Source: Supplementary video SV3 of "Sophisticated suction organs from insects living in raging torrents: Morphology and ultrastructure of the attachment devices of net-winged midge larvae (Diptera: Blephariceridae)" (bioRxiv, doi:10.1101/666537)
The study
The authors examine the suction organs that net-winged midge larvae use to hold on to rocks in fast alpine streams, combining electron and confocal microscopy, X-ray micro-tomography and filming of live larvae.

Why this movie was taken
It is part of the description of the small structures on the suction disc, the part of the organ that meets the surface. A live, wild-collected, untreated Liponeura cinerascens larva sits on a glass coverslip with a little aquarium water, and part of a suction disc is filmed by interference reflection microscopy in green light (546 nm). There is no stain: grey level reflects the distance between disc and glass. Black means close contact, white slightly further away, grey further still. Single panel; no clock is printed and the frame interval is not stated. Scale bar 20 µm. The frames carry no labels for individual structures.

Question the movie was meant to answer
How do the microstructures of a live larva's suction disc behave at the glass surface over time?

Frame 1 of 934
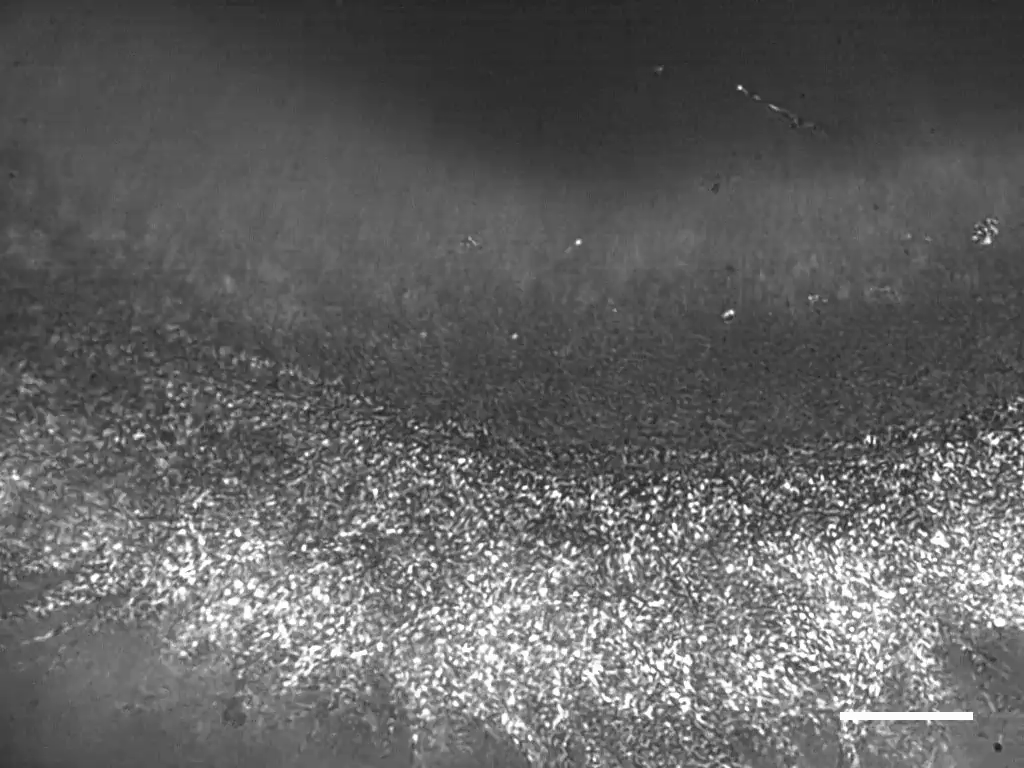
The Liponeura larva grips rock with ventral suction organs, each a cuticular disc around a central opening to a suction chamber. In blepharicerids, muscles pull a piston to lower the chamber pressure, and a rim must stay sealed as water presses the disc down; a softer outer fringe layer lies outside that seal (PMC8565926). The underside of the disc carries dense, tiny cuticular spines, the microtrichia, which in related larvae point toward the centre, touch smooth glass only by their tips, and probably interlock with surface roughness to resist shear (PMC8565926). Smooth glass offers nothing to interlock with, so the movie tests how their contact changes in a living animal.

At this moment a curved band of disc, tens of micrometres wide, lies close to the glass: it resolves into closely packed bright specks with black gaps and points, most likely microtrichia tips at slightly different heights, with only some in close contact. The band's curvature puts the disc centre probably on its concave side, where the texture becomes a fine stipple and then diffuse grey, probably because the cuticle is lifted away from the glass; that darkness should not be read as contact. The opposite, ragged edge, drawn out in places into feathery rows, is probably the outer fringe, with open water beyond. The contact is therefore partial and uneven, and one frame cannot show whether the disc is attaching, holding or releasing.

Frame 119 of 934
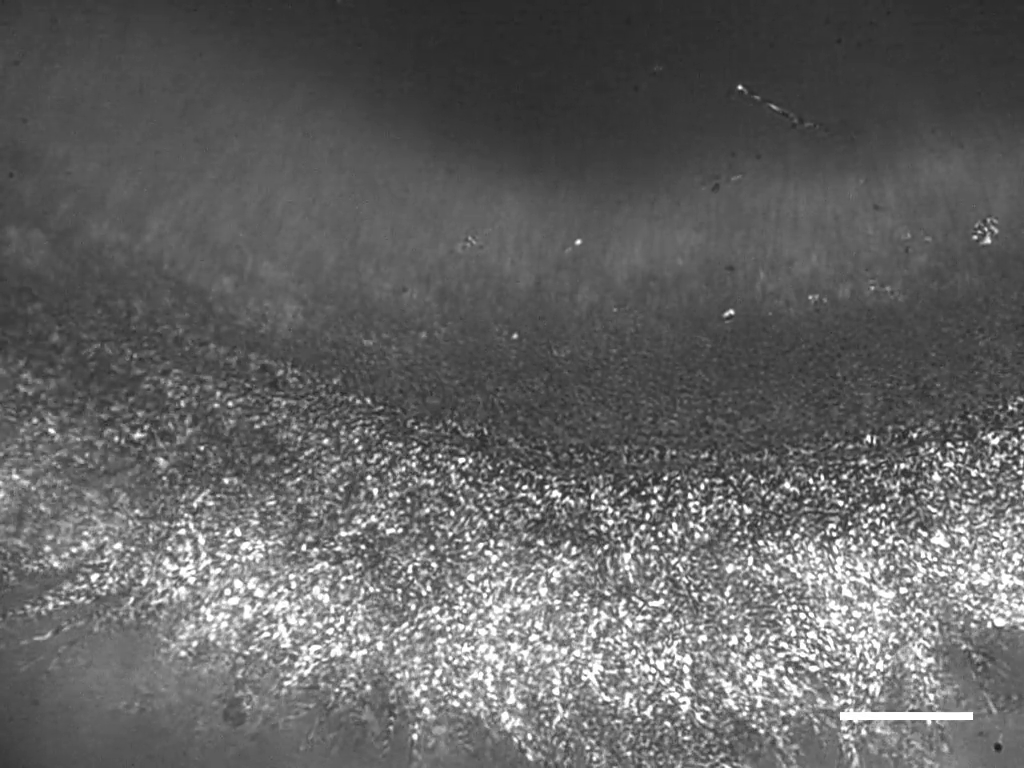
The disc is holding its place on the glass: the densest microtrichia in the middle of the contact band keep their speck pattern, and particles beneath the disc do not move, so this stretch of cuticle has neither slid nor peeled. For a suction organ, that steadiness fits passive holding, with spines pressed down by the disc above, though the movie does not show the chamber pressure.

The exception is chiefly one flank of the band, where contact is patchier. Its speckle rearranges abruptly twice, near frames 54 and 117, each time within about ten frames, and between these events it creeps back by roughly half a micrometre. The ragged outer edge and the inner border of the band flicker faintly at the same moments, with no net advance or retreat. Because interference contrast responds to gaps of around 100 nm, very small tilting or vertical movements would suffice. Two events do not establish a rhythm, but their suddenness and slow recovery suggest a pulse from inside the animal, such as muscle or body fluid, more than random drift or stirring of the water.

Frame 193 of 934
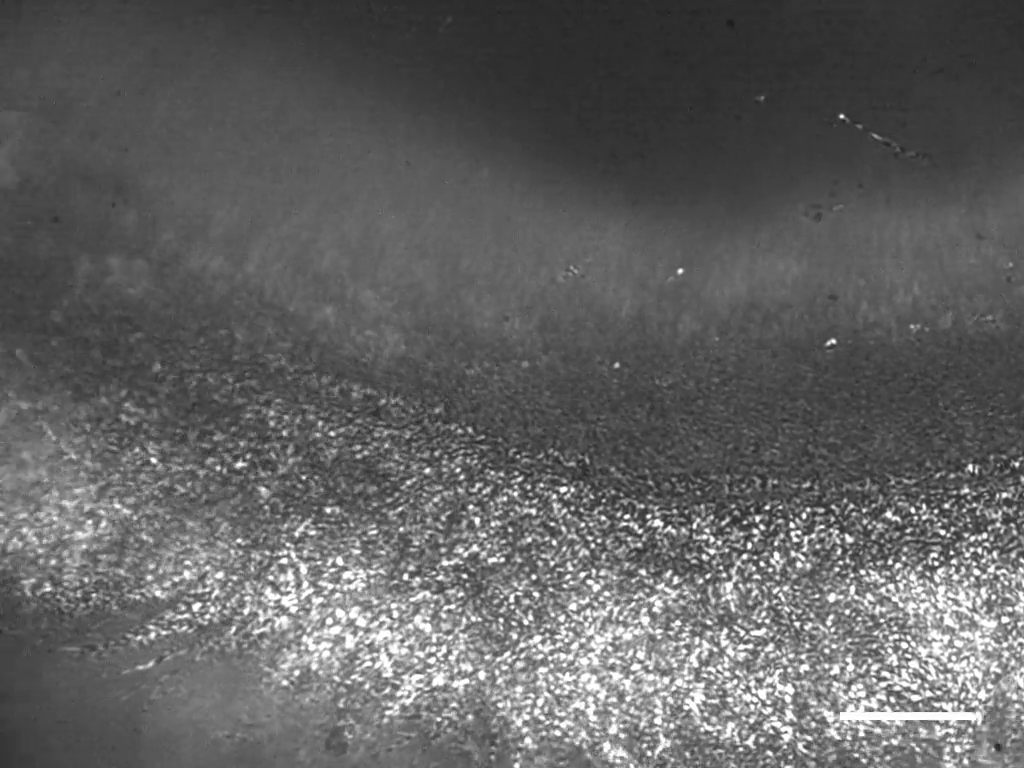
The disc keeps its grip, and the apparent slide is most likely the preparation being moved under the microscope. Late in the interval the microtrichia, inner zone and outer margin all shift together by about 16 µm. Small particles beneath the disc and a mark beyond its edge shift by the same distance, which points to the glass moving too, not cuticle slipping over it. An animal crawling would probably drag or shear its spines against such landmarks.

Allowing for this move, the microtrichia in the middle of the band largely keep their speck pattern and spacing, and the inner contact boundary keeps its curve, with no sign of a peeling front. The patchy flank, however, rearranges abruptly again near frame 181, just as the sideways travel begins. That is about 64 frames after the last such jolt, matching the gap between the first two, so a regular internal pulse now looks more likely than a response to the stage. More of the flank is now in view, so its greater extent is newly exposed rather than newly formed contact. Sustained chamber suction could explain the hold, but on still glass the disc might also rest there passively.

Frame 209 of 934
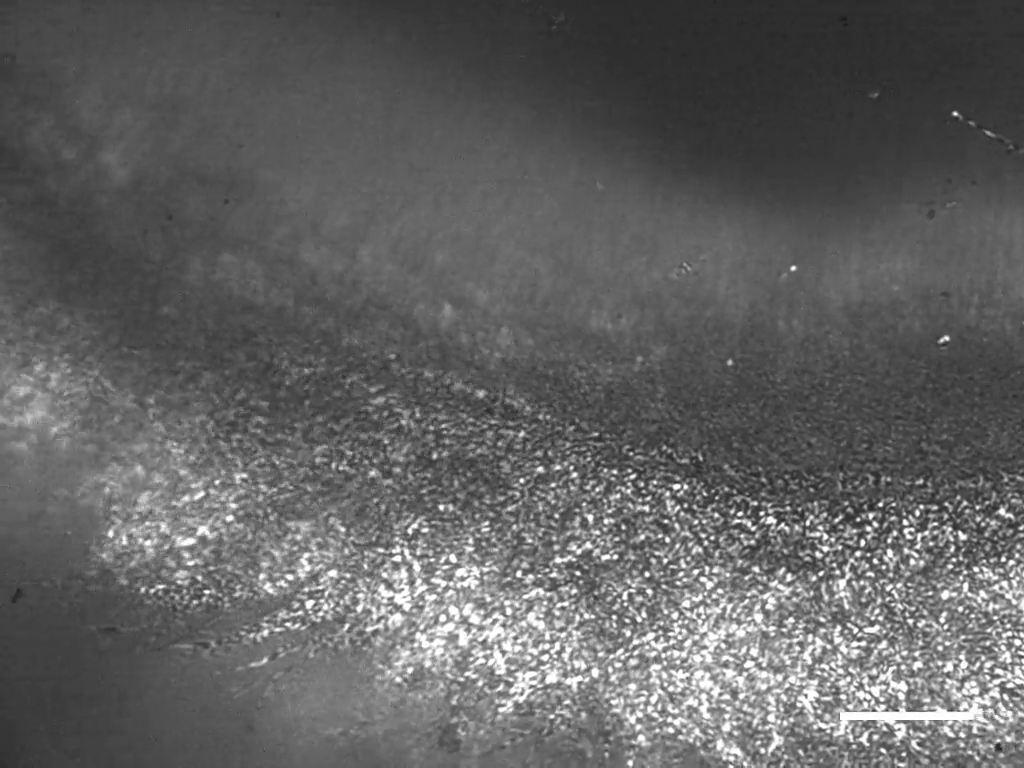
The larva keeps its disc held to the glass while the preparation is carried about another 16 µm, fairly evenly, in the same direction. The central microtrichia, the stippled inner zone and the particles beneath the disc travel together, as does a dark mark outside the margin, so this again looks like stage movement and not crawling. The central spines keep their spacing and the inner contact boundary its curve.

The move uncovers the end of the patchy flank, where contact breaks into separate patches with smooth grey between. There the cuticle probably sits further from the glass, or the margin turns inward; nothing shows it peeling.

Within the flank, contacts are redistributed: once the move is allowed for, some inner microtrichia fade while others closer to the outer margin become brighter and sharper. These spines probably tilt or change height slightly as the disc flexes, through muscle activity or drag during the move, though a small focus shift could contribute. The centre's stability suggests this loosely pressed flank is more compliant.

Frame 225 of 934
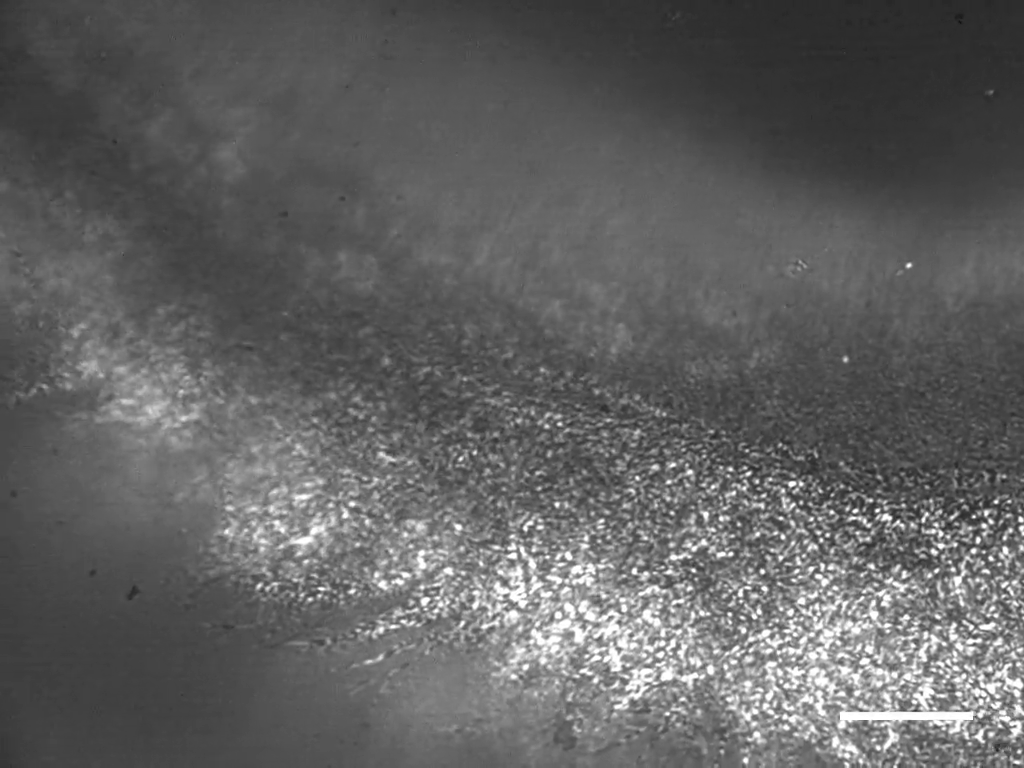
The disc still holds, and no stretch of it attaches or lets go while the preparation is carried about another 17 µm at a fairly even pace. Central microtrichia, flank contacts, particles under the disc and the dark mark outside the margin all travel the same distance, so stage movement remains the best explanation. Even the tapering rows of contact at the outer margin, perhaps a marginal fringe or fold, keep their arrangement.

The newly exposed cuticle corrects my last note: the flank does not end there. Contact continues around the disc's curve as separate, fainter patches, with smooth bays between them that keep their shape, so the fit to glass is probably uneven around the circumference. The flank spines soften and dim slightly, which could mean they lift a little, but motion blur or focus drift would look the same. These patches alone cannot show whether the chamber seal is intact.

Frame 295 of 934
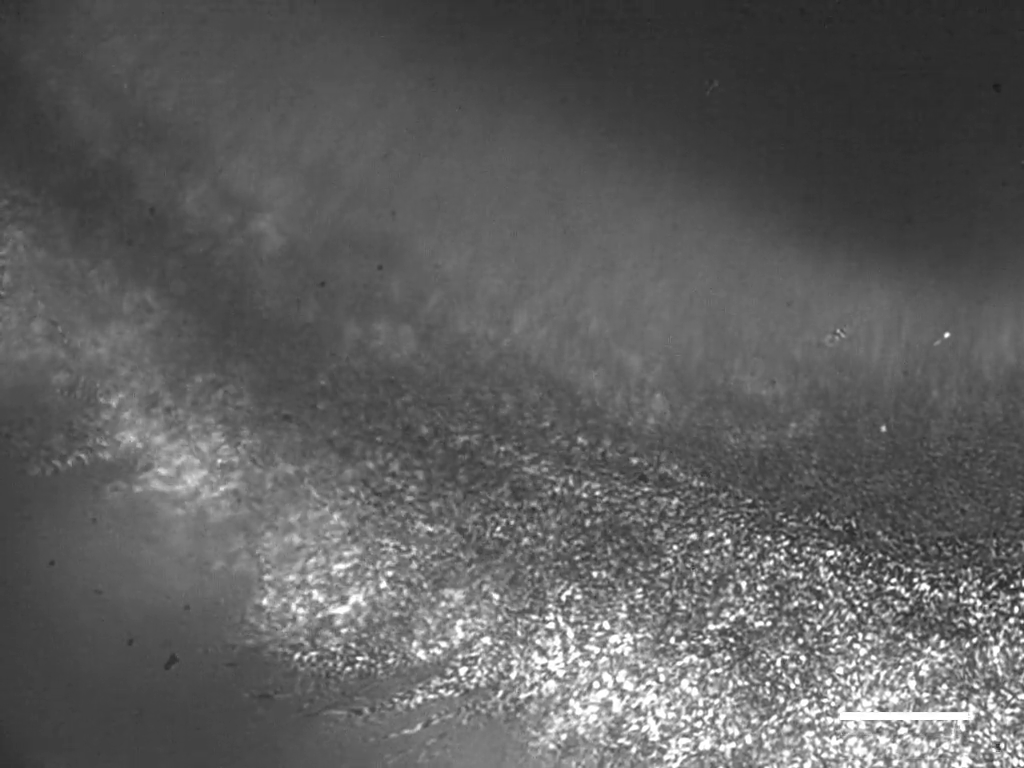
The disc remains attached without visible net peeling or slipping, while its patchy flank makes another abrupt, reversible adjustment. The preparation shifts about 5 µm early, pauses, then moves about 10 µm in another direction. Central spines, particles under the disc and the mark beyond its margin travel together both times, again pointing to stage movement.

The pause is the useful part. Near frame 245, with the particles stationary, the flank speckle rearranges within about ten frames and then settles more slowly, while the densest contacts nearer the middle do not change. Drag from the move and motion blur, which I offered earlier, cannot explain this, and a focus shift should affect the neighbours too. It is the fourth such jolt, each about 64 frames after the last, so the flank is being pulsed at a steady rhythm. Its cuticle probably flexes slightly, tilting the spines or changing their gap to the glass. A heartbeat pushing body fluid or a regular muscle contraction could drive this; neither is in view, and without a frame interval its rate is unknown.

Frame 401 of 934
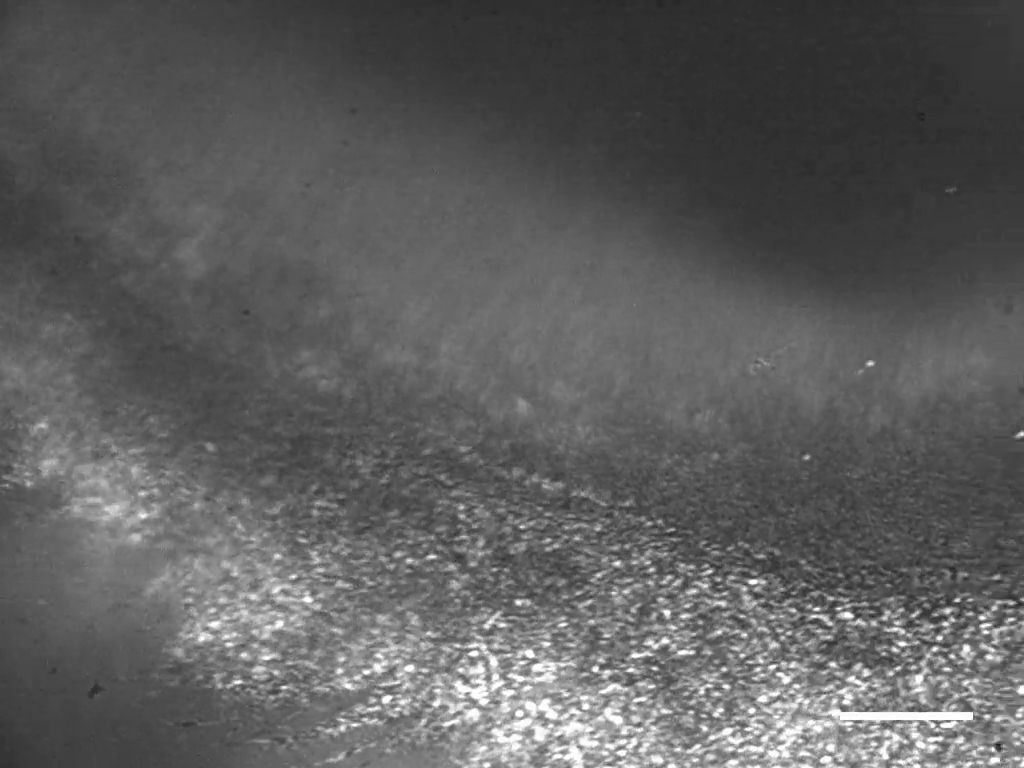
The disc stays attached, and its flank keeps flexing in a steady rhythm while the rest stays put. After a small early move of about 4 µm, the preparation is still for most of the interval: particles under the disc and dense central contacts hold their positions. Yet the flank rearranges abruptly near frame 308 and again near 372, continuing the beat of about 64 frames seen before. Between these jolts its spines creep sideways together by roughly 1 µm, fast at first and then more slowly, before the next one disturbs them. The rows at the outer margin barely change place.

This adds sideways play to the height changes I inferred before. Loosely pressed microtrichia probably tilt or slide a little as the thin cuticle flexes, whereas the central ones are pinned more firmly. The regular beat, sudden onset and slow recovery suit a heartbeat moving body fluid, or another regular muscle contraction, better than occasional voluntary adjustment or water movement.

At the end everything travels together about 12 µm, again fitting stage movement; the spines' streaked look there is motion blur, not reorientation.

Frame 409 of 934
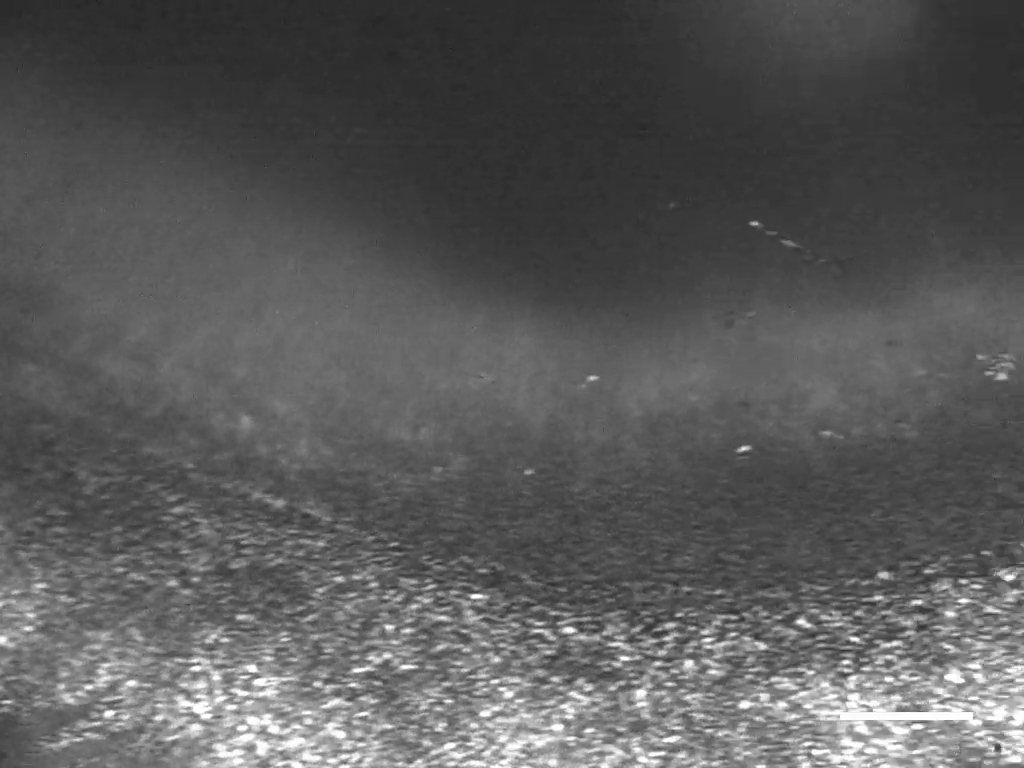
The disc keeps its contacts while the preparation is carried about 42 µm, the fastest and longest move yet, and still under way at the end. Individual spines in the band, the stippled inner zone and particles under the disc all travel the same distance, so the cuticle has not visibly slipped on the glass. Motion blurs the spines sideways, so small bending cannot be judged.

The move brings more of the disc into view. The contact boundary now bends back toward the concave side, which strengthens my reading that the disc centre lies there. Particles stay crisp where the cuticle above is diffuse, probably because they rest on the glass beneath a water-filled gap. That fits a disc pressed mainly by its spine-bearing band and raised inside it, as a suction chamber would require. A hazy brighter area deeper toward the centre moves with the disc, so it is newly exposed; it may be the rim of the central opening or part of the piston.

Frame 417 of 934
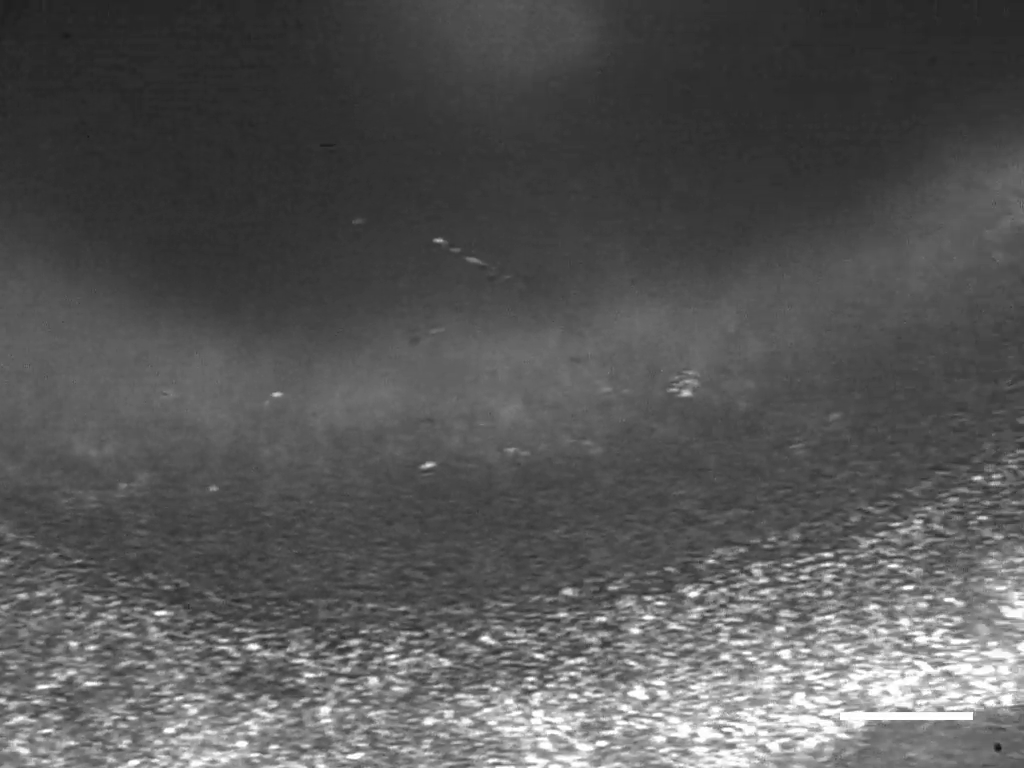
The disc holds its contacts while the preparation travels about another 48 µm in nearly the same direction, at an even pace that does not let up. Spines along the inner contact boundary, particles beneath the disc and the hazy central patch all move together, so stage movement again fits better than crawling or slip. Horizontal blur hides any fine spine bending.

The uncovered cuticle shows the contact band curving around the other side, with the stippled and diffuse zones following it and the hazy patch roughly midway between the two sides. This strengthens the view that the patch belongs to the central opening or piston. The concentric zones probably reflect a disc that rises off the glass toward its centre, with shorter or raised microtrichia inward.

Toward the newly seen outer margin the specks merge into near-continuous white. In this imaging that means a small gap, not the closest contact, so the margin there probably hovers slightly above the glass; its seal cannot be judged.

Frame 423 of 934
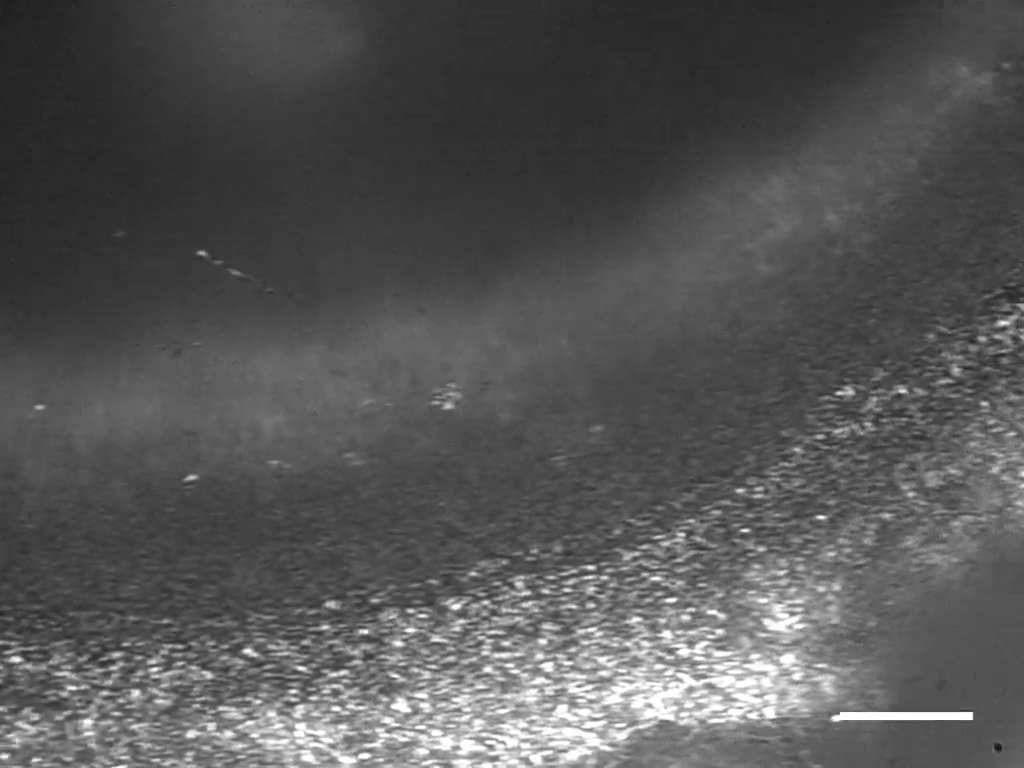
The disc keeps its hold while the preparation is carried about another 36 µm at the same even pace. Particles beneath the disc, the inner contact boundary, a bright cluster of contacts near the outer margin and the hazy central patch all keep their relative positions, so neither crawling nor slip is evident.

The move follows the contact band further around the disc, where it changes character. The microtrichia thin to a narrower, dimmer belt of separate specks, and the outer rim blurs into haze, then smooth grey. The near-continuous white margin in my last note is therefore a local sector, not a uniform rim. Cuticle around the disc probably sits at different heights, with this rim lifted further from the glass. The grey wedge may be just outside water, or the edge of the V-shaped notch known in this species' discs (PMC7286893); too little shows to decide.

